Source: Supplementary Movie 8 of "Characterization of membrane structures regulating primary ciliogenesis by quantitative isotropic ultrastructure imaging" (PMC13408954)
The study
The authors use volume electron microscopy and super-resolution light microscopy in cultured human cells (RPE1 retinal pigment epithelial cells and fibroblasts) to examine how membranes are organised at the mother centriole, the centriole that bears distal appendages, when cells build a primary cilium.

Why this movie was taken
Electron microscopy gives only static views, so the authors also filmed living cells. One RPE1 cell is shown after serum withdrawal, which induces cilium formation. Green is SMOM2-GFP, a variant of the ciliary transmembrane receptor Smoothened, used to follow vesicles and ciliary membrane. Magenta is SNAP-tagged CEP83, a distal appendage protein labelled with a far-red dye, marking the mother centriole; it can look like a ring when the appendages face up or down in the imaging plane. Panels: green, magenta, merge. Live SIM² imaging, maximum projections around the centriole, one frame every 10 min; printed clock (read as h:min) 00:00 to 02:30. Scale bar 500 nm.

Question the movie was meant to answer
How does the SMOM2-GFP signal at the mother centriole change over time, in position and shape, relative to CEP83?

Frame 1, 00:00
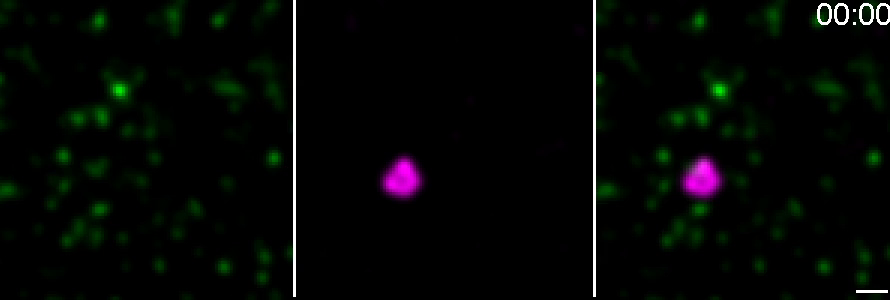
The cell is at an early stage of preparing to build a cilium: its mother centriole is ready, but little receptor-bearing membrane has gathered there. CEP83 sits at the base of the distal appendages (PMC5964178), the nine blades that let the mother centriole capture membrane. Here it forms one compact patch about half a micrometre across with a slightly dimmer core, consistent with an appendage ring seen roughly end-on.

In RPE1 cells, other work shows that serum withdrawal brings small vesicles to these appendages. They fuse into a larger ciliary vesicle over the centriole, and the axoneme then grows into it, stretching it into two layers: the ciliary shaft membrane around the axoneme and an outer sheath (PMC6347608, PMC13189621). SMOM2, an activated Smoothened that enters cilia, lets the movie follow that membrane.

At present SMOM2-GFP is spread through the cytoplasm as many separate puncta, probably transport vesicles or endosomes, each too small for its shape to be resolved. The brightest lies more than a micrometre from CEP83. Only a faint SMOM2 patch overlaps the appendages, which could be a first docked vesicle or one passing above or below, since the projection collapses depth. No elongated ciliary membrane is visible. The test is whether SMOM2 becomes concentrated and persistent at CEP83, then changes shape.

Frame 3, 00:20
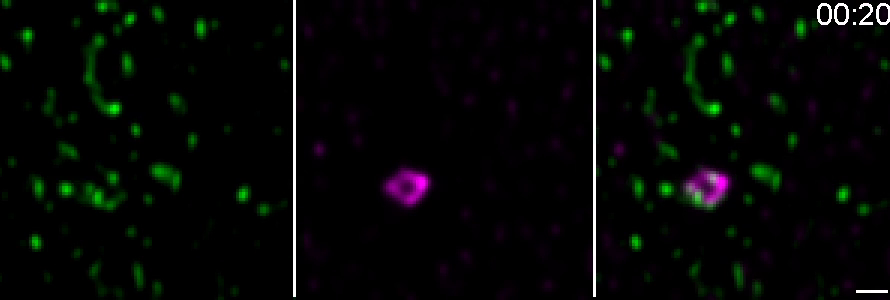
The mother centriole is now gathering receptor-bearing membrane at its distal appendages, but the arrangement is still changing. By 00:10 SMOM2-GFP stands out at CEP83, with a strong patch on one side of the ring and weaker ones around its edge. At 00:20 SMOM2 is still strongest on that same side, but is spread into spots and a short arc along and slightly outside the rim, with a separate spot on the far side and an emptier centre. Membrane therefore seems to stay attached to one part of the ring while its shape changes, although vesicle exchange between frames cannot be excluded.

This fits vesicles or short tubules docked on individual appendages better than a cap over the whole centriole. The arc could also be a C-shaped vesicle that spans several appendages, a form the study's electron microscopy shows on an RPE1 mother centriole.

The CEP83 ring now has a clear hole, so the appendages are seen nearly end-on, a view in which an outgrowing cilium would be foreshortened.

Nearby SMOM2 membranes now include a curved tubule over a micrometre long, ending in a bright spot. It does not reach CEP83, so it is probably a transport or endosomal carrier rather than a cilium; whether it will deliver membrane is unknown.

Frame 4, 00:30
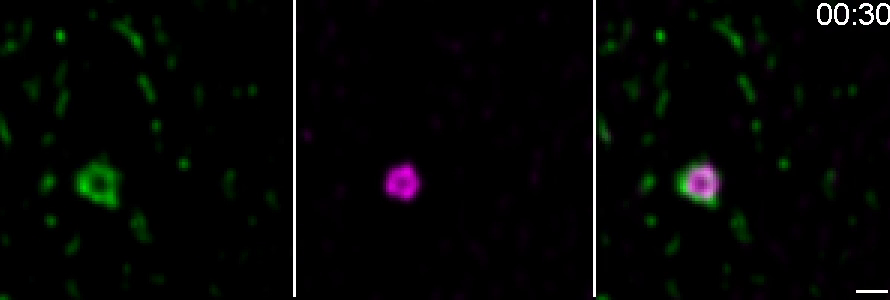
The mother centriole has gone from holding scattered membrane pieces to being encircled by receptor-bearing membrane. SMOM2-GFP now forms a brighter, nearly continuous ring with a dim centre. The ring is about 0.43 µm across its crest, against about 0.3 µm for CEP83, as expected if the membrane lies toward the outer tips of the appendages while CEP83 sits at their roots (PMC5964178). It is not concentric: it is shifted about 0.1 µm and is strongest on the side where SMOM2 was concentrated before. Uneven membrane, tilt, or centriole movement between the two exposures could cause that.

Probably the docked vesicles or short tubules fused, or spread sideways from one appendage to the next, into a ring- or C-shaped compartment. The study's electron microscopy supports this, showing single vesicles of C-shaped and toroidal form on RPE1 mother centrioles. Two alternatives remain here: closely packed vesicles blurred together, or a cap whose edges look brighter because its membrane is seen side-on there. The uneven outline fits incomplete remodelling.

The long curved tubule is gone from its earlier place, and several SMOM2 carriers near the centriole are no longer there. They may have supplied the ring, but could equally have broken up or moved away. CEP83's smaller, more even ring probably reflects a change in tilt. No elongated cilium is visible.

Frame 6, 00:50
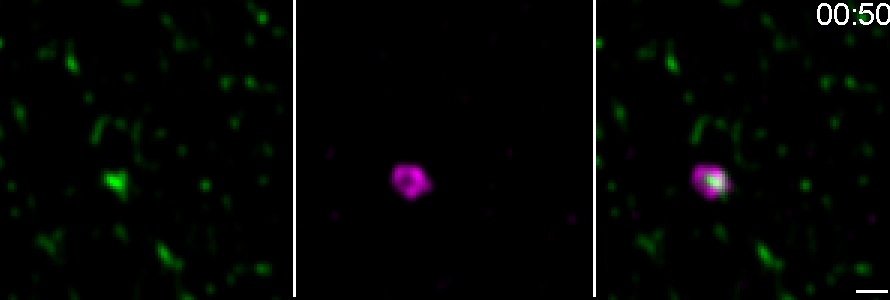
The mother centriole's receptor-bearing membrane has been reorganised from a collar around the appendages into a compact body within the ring. The SMOM2-GFP ring is gone by 00:40, replaced by one bright spot inside the CEP83 outline, off-centre, with short faint arms to either side. At 00:50 the membrane is still there as a small wedge reaching from the ring's hole onto one side. CEP83 is again an open ring, so a change in tilt alone is unlikely to explain the shift.

Two readings fit. The ring- or C-shaped compartment may have closed inward, with SMOM2 concentrating where the ciliary membrane will form. Alternatively, much of the collar detached and one docked vesicle remained or arrived. SMOM2 signal over the appendages falls by about half as the collar goes while the surrounding carriers keep their brightness, so general dimming is not the reason; some membrane may have left, though a maximum projection also hides membrane stacked in depth. The body is about 0.25 µm wide, half the width of the CEP83 patch, so it does not look like the broad ciliary vesicle that spans the whole appendage ring in the study's electron microscopy of a fibroblast.

The arms could be collar remnants or attached tubules, which other work finds on ciliary vesicles in RPE1 cells (PMC6347608). The switch fell within one ten-minute gap, so fusion itself was not seen, and no elongated cilium is visible.

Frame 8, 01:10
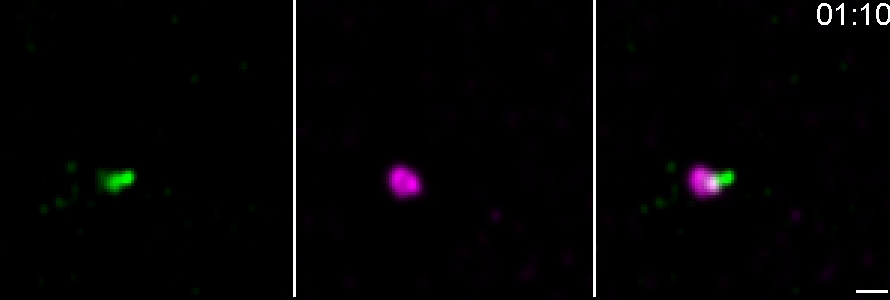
The mother centriole's membrane has begun to project outward, the first shape in this movie that looks like a cilium starting to grow. At 01:00 SMOM2-GFP was one compact, round spot about 0.23 µm wide, near the hole in the CEP83 ring but set toward one side, which supports a single membrane body more than leftover collar fragments. It is far narrower than the appendage ring, so it may be a small ciliary vesicle or the first bud of ciliary membrane seen partly end-on. By 01:10 it has become a short rod about 0.45 µm long, still rooted on the appendages, with a bright end about 0.2 µm beyond CEP83 on the side toward which the spot was displaced.

Probably the axoneme is pushing into the vesicle and drawing its membrane out, although the axoneme is unlabelled. CEP83 has lost its clear hole, but its outline stays a broad oval, about four-fifths as wide as long in both frames. The appendage ring has therefore turned little, and tilt probably explains only a small part of the new length. A newly attached vesicle or tubule could look similar.

The surrounding SMOM2 carriers look far fainter and fewer. Fusion with the growing membrane could contribute, but bleaching, focus or display scaling could too, so this is not evidence that the cytoplasmic pool was used up.

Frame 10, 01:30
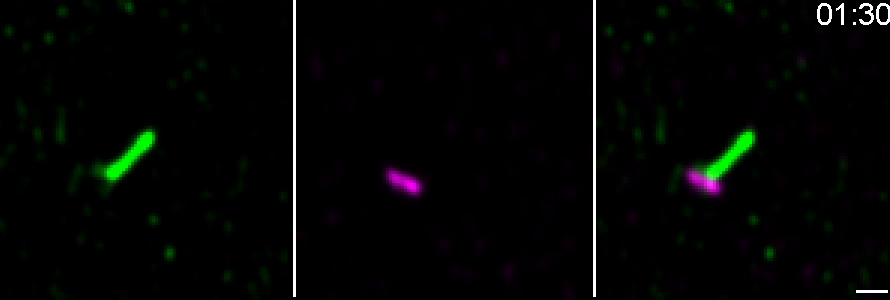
The mother centriole now carries what is very probably a young primary cilium. SMOM2-GFP forms a continuous rod rooted near the middle of the CEP83 signal, about 0.7 µm long at 01:20 and 1 µm at 01:30, which favours outgrowth over a passing tubule. Probably the axoneme is lengthening inside while incoming membrane extends the cilium. The membrane around the axoneme and the outer sheath that encloses an intracellular cilium cannot be separated here, so the rod is best called ciliary membrane.

CEP83, a broad oval at 01:10, is a narrow oval at 01:20 and a thin bar across the base of the rod at 01:30, so the appendage ring is now edge-on and the cilium projects from its distal face. The centriole turned mainly after the rod had appeared. Loss of foreshortening adds something to the elongation, but the ring was already steeply tilted at 01:20, so most of the 0.3 µm gained by 01:30 is probably real growth.

Faint SMOM2 flanks the base at 01:30, perhaps membrane at the appendages, a forming ciliary pocket or an attached tubule. SMOM2 carriers are visible again throughout the cytoplasm, so their dimming at 01:10 did not mark lasting depletion.

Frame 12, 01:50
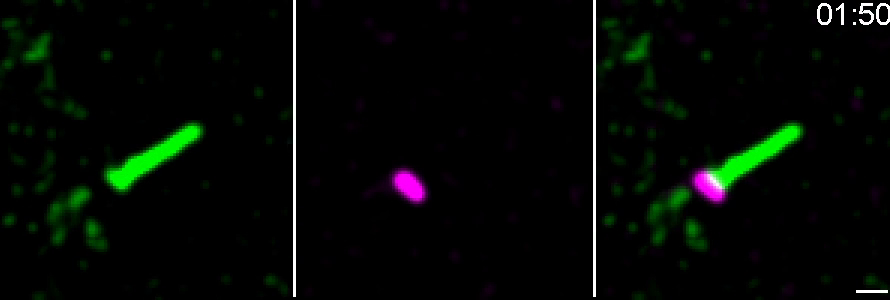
The young cilium is still growing, and this interval gives the largest gain in length so far. Its SMOM2-GFP membrane goes from about 1 µm to nearly 1.3 µm at 01:40 and 1.7 µm at 01:50. The appendage ring was already edge-on at 01:30, leaving little length to unmask, and CEP83 does not become narrower afterwards, so this is mostly real lengthening. CEP83 looks broader than before, but its signal is now saturated, so this does not show that the ring turned back. Between 01:40 and 01:50 the appendages and cilium turn in the same direction, by about 10 and 20 degrees, as expected if the ciliary membrane is anchored to the centriole.

The ciliary membrane now flares at its base and meets the distal side of CEP83 in a broad band. This could be membrane spreading over the appendages or a developing ciliary pocket, though stronger signal also widens these structures.

Receptor-bearing membranes also gather behind the centriole, opposite the cilium: one curved body beside CEP83 at 01:40, then several short, elongated pieces. They are probably endosomal or Golgi-derived carriers that could supply the cilium, but no fusion is seen.

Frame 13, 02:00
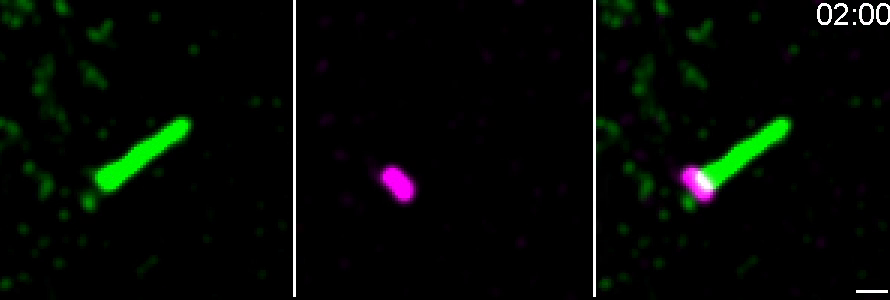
The young cilium has paused, or nearly paused, in its lengthening. Its SMOM2-GFP membrane stays at about 1.7 to 1.8 µm after gaining roughly 0.4 µm in the previous ten minutes. CEP83 is at least as edge-on as before, so tilt is unlikely to be hiding much new length. One interval cannot separate a pause from uneven growth, perhaps set by the supply of tubulin or membrane.

The basal flare has become less distinct: the ciliary membrane now meets the middle of the CEP83 bar, and the lower half of the cilium looks slightly thicker than the tip. Membrane may have evened out along the base, but the saturated signal makes width a weak guide, so the earlier flare is not firm evidence for a ciliary pocket.

Most of the SMOM2 carriers clustered behind the centriole are gone, leaving one small spot beside CEP83. They may have fused with the cilium, but without matching elongation, dispersal is just as plausible.

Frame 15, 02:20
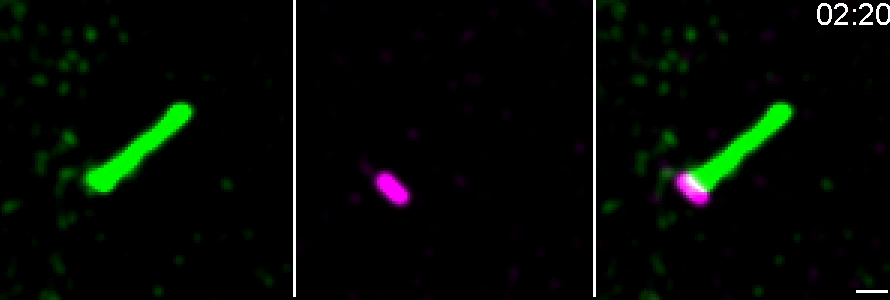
The young cilium holds its length for another ten minutes, then lengthens again. Its SMOM2-GFP membrane stays near 1.75 µm at 02:10 and reaches about 2 µm at 02:20. CEP83 remains a similar edge-on bar throughout, so the gain is probably mostly real growth, though brighter, saturated signal may add a little. Elongation therefore looks uneven, with the axoneme presumably extending again inside the membrane.

Receptor-bearing membrane also redistributes along the cilium. The tip, tapered at 02:10, becomes rounded and wider than mid-shaft, perhaps because SMOM2 or membrane accumulates there. The base flares again, meeting CEP83 across most of its distal side, which fits membrane spreading over the appendages or a ciliary pocket.

A small spot touches the base of the cilium beside CEP83 at 02:10 and is no longer distinct at 02:20. It may be the carrier seen there earlier, now fusing, but ten-minute gaps cannot establish its identity, and departure or overlap in projection is possible. In other live imaging of RPE1 cells, vesicles marked by the exocyst protein EXOC6A both join and leave the ciliary pocket (PMC13189621). A branched SMOM2 cluster near the centriole appears at 02:10 and has largely broken up or moved by 02:20.

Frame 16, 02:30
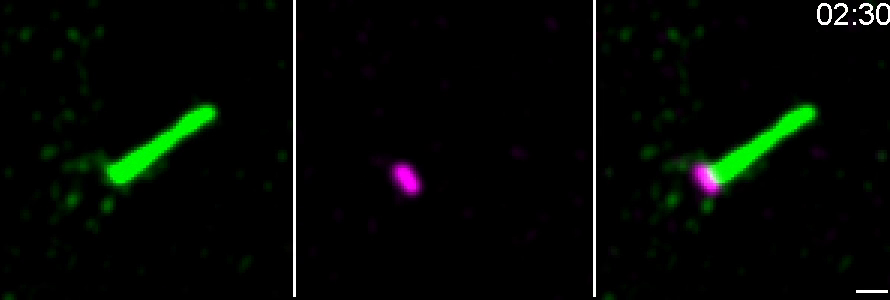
The young cilium has held its new length and moved as one unit with its mother centriole. Its SMOM2-GFP membrane stays at about 2 µm, so the earlier gain persists, and any further growth is too small to separate from measurement error. CEP83 remains an edge-on bar across the base; bar and cilium shift about 0.3 µm, which the whole cell or stage could also cause, and turn in the same direction by about 11 and 5 degrees, as expected if the appendages anchor the ciliary membrane.

The cilium narrows from its base to mid-shaft, then stays slightly wider just behind the tip, so the distal swelling persists and SMOM2 or membrane may be enriched there. The signal is saturated, so width cannot tell more receptor from a broader tip. Faint SMOM2 flanks the lower shaft and trails behind CEP83, perhaps pocket membrane or an attached tubule; other work finds tubules on the ciliary pocket of RPE1 cells (PMC6347608). Separate carriers lie nearby; none is seen fusing.

Across the movie, SMOM2 goes from scattered puncta to a collar around the appendages, then a compact body within the ring, then a rod of ciliary membrane projecting from CEP83's distal side, lengthening unevenly.

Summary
A mother centriole builds a cilium by capturing membrane on its distal appendages, merging it into a ciliary vesicle, and extending an axoneme that stretches the vesicle into ciliary membrane and an outer sheath, as known from other work (PMC6347608, PMC13189621). Here, SMOM2-GFP reports receptor-bearing membrane and CEP83 marks the appendage bases. At 00:00 SMOM2 was mostly scattered carriers, with only a faint patch at the centriole. By 00:10–00:20 patches and a short arc lay along the appendage ring, strongest on one side, and at 00:30 they formed a nearly continuous collar extending beyond CEP83. By 00:40 a compact body about 0.25 µm wide had replaced it inside the ring, either a small ciliary vesicle or the first ciliary bud. A short rod appeared at 01:10 and reached about 1 µm by 01:30, while CEP83 turned from a broad oval to an edge-on bar after 01:10. The young cilium then lengthened unevenly: about 1.7 µm at 01:50, little change until 02:10, and about 2 µm at 02:20–02:30, always rooted at CEP83. The axoneme and individual fusion events were not visible.

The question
SMOM2-GFP moves from scattered puncta to the appendages (00:10–00:20), surrounds and slightly exceeds the CEP83 ring (00:30), condenses inside its outline (00:40–01:00), then projects from CEP83 as a rod (01:10–02:30). The movie answers the question clearly for this sequence of positions and shapes in one cell; 00:30, 01:00, 01:30 and 02:30 show it best. It answers only partly how the changes happen. Ten-minute gaps hide fusion and the switch from collar to compact body, projection collapses depth, and centriole turning adds to apparent elongation, mainly between 01:10 and 01:20. Whether this collar is one continuous membrane or packed vesicles remains unresolved, but the study's electron microscopy shows single C-shaped and toroidal vesicles on RPE1 mother centrioles, which favours one membrane.

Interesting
The collar disappears within one interval, and SMOM2 signal at the centriole falls by about half while nearby carriers stay as bright. The collar may close inward, or partly detach; stacking in depth could also hide signal. Its replacement is clear; the mechanism is uncertain. Faster volumetric imaging, correlative electron microscopy at 00:30- and 00:40-like stages, and depletion of EHD1, which helps assemble the ciliary vesicle (PMC6347608), would test this.

The rod appears before the centriole turns edge-on: CEP83 is still a broad oval at 01:10 and narrows by 01:20–01:30. Turning might follow outgrowth, through microtubule or actin forces, or be chance tumbling. The order is fairly clear; any link is a guess from one cell. Tracking three-dimensional orientation in many cells, with and without cytoskeletal drugs, would test it.

The cilium gains about 0.4 µm between 01:40 and 01:50, then nearly stalls for twenty minutes. Tubulin or membrane supply may limit growth. Unevenness is moderately certain, given saturation and projection. Imaging an axonemal marker, intraflagellar transport and RAB8 carriers together would show which changes first.

